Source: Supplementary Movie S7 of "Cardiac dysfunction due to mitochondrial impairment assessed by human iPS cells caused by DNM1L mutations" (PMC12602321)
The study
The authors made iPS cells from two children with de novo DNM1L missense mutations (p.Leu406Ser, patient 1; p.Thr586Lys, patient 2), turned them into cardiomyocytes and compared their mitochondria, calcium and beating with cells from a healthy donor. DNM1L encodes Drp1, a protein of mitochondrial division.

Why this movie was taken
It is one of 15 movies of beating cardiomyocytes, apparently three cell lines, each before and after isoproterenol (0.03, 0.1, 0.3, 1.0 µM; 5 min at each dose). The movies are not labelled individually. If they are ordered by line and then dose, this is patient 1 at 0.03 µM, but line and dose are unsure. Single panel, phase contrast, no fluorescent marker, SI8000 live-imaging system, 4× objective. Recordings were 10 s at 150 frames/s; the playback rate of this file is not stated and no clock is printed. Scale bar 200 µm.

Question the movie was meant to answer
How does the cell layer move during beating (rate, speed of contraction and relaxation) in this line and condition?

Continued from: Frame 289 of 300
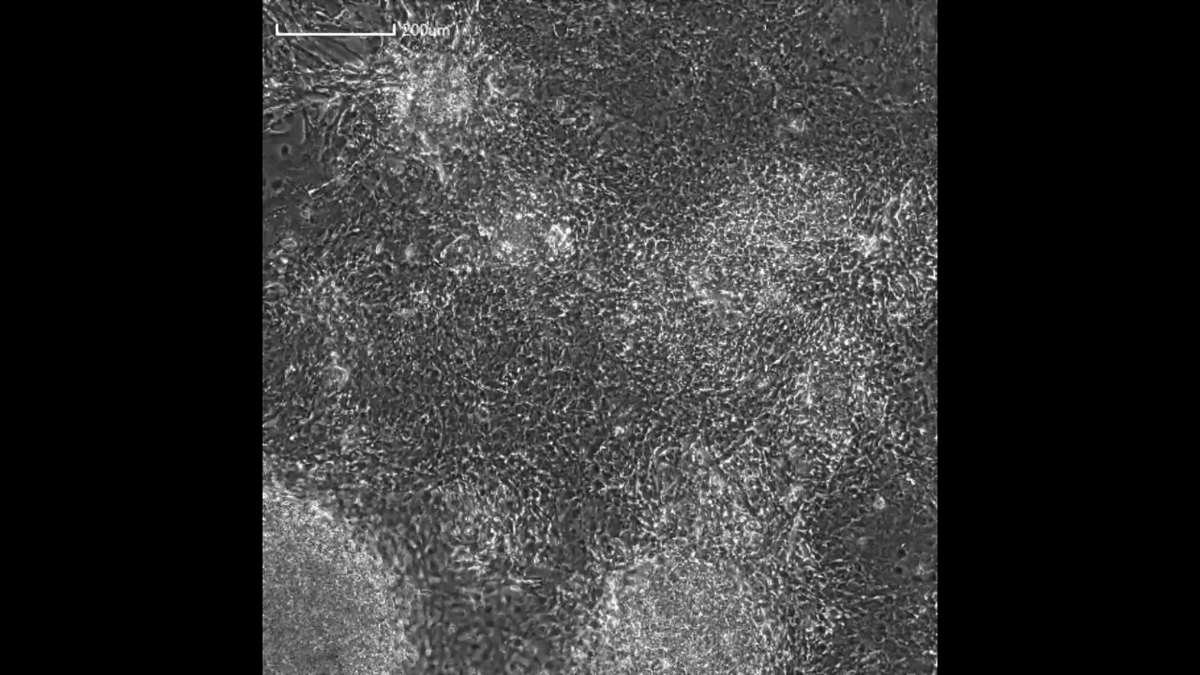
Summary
Pacemaker-like cells in such sheets depolarise spontaneously, gap junctions spread the action potential, and calcium engages cross-bridges. SERCA and the sodium–calcium exchanger then remove calcium so that the tissue relaxes.

This sheet made six clear, synchronous and nearly identical beats, starting at frames 8, 59, 111, 162, 213 and 265. In each, cells between the two mounds were drawn about 12 µm toward the cluster-side mound, the other mound's facing rim about 9 µm, a patch at the field's edge 9–10 µm and the compact cluster nearly 5 µm; much of the layer moved only 1–3 µm. Shortening was abrupt, held briefly, and was followed by a slower return. Cells came back to the same places within about half a micrometre, so diastole was complete, with no creeping contracture and no local twitching. A texture change at frame 251 came without displacement and is a video refresh.

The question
Largely answered for this well, on the assumption that 300 frames span 10 s. Intervals of 51–52 frames give 1.71 s per beat, about 35 per minute, very regular. Averaged over the field, displacement peaks at 2.3 µm and passes half of this in under 0.1 s, at up to 25–31 µm/s. Relaxation starts about 0.3 s after onset, is half done at 0.4 s and nine-tenths done at 0.5–0.6 s, at up to 10–12 µm/s, so it is about a third as fast as shortening. The file holds 300 frames rather than the 1,500 expected from 150 frames/s for 10 s, so peak speeds are probably underestimated, and the first beat's relaxation is blurred by held frames.

Companion movies S6 and S10 show the same field at about 63 and 22 frames per beat (29 and about 80 per minute). That ordering supports a rising isoproterenol series with S7 second, but does not prove it. S1 and S2 show a different field, presumably the control; there mean displacement is 3.5 µm, shortening 34–37 µm/s and relaxation 33–37 µm/s. The weaker motion and slower relaxation here agree with the supplement's statement that patient-derived cells had lower contractile and diastolic function. One field per line, with line and dose unlabelled, cannot tie this to Drp1.

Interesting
1. Relaxation is the part that differs most: about three times slower than in S1 and S2, while shortening is only modestly slower. In S10, at over twice the rate in the same field, it is still about 12 µm/s, so slow beating alone does not explain it. In other hiPSC-cardiomyocyte sheets isoproterenol speeds the fast part of relaxation, probably through SERCA (PMC7511828). A weak lusitropic response here could reflect poor calcium uptake, long action potentials or limited ATP. Confidence is high for the measured contrast, low for its cause. Calcium and voltage imaging under equal pacing, with ATP measurements and corrected isogenic cells, would test it.

2. Motion is uneven but repeats almost exactly. Tissue beside the cluster-side mound and in parts of mid-layer is compressed, while the other mound's near rim, the edge patch and a thick ridge spread; the cluster-side mound's interior stays still. Thin tissue may shorten actively and stretch thicker, weaker or stiffer parts. Confidence is high for the pattern, low for which tissue is active. Troponin and vimentin staining, stiffness mapping and traction force microscopy would test this.

3. The whole field starts within about one or two frames, but the edge patch and bright mid-layer cells trail by 15–40 ms in every beat. This could be conduction delay or the time needed to take up mechanical slack. Confidence is moderate for the lag, low for its cause. Optical mapping at high speed, with and without a gap-junction blocker, would separate them.

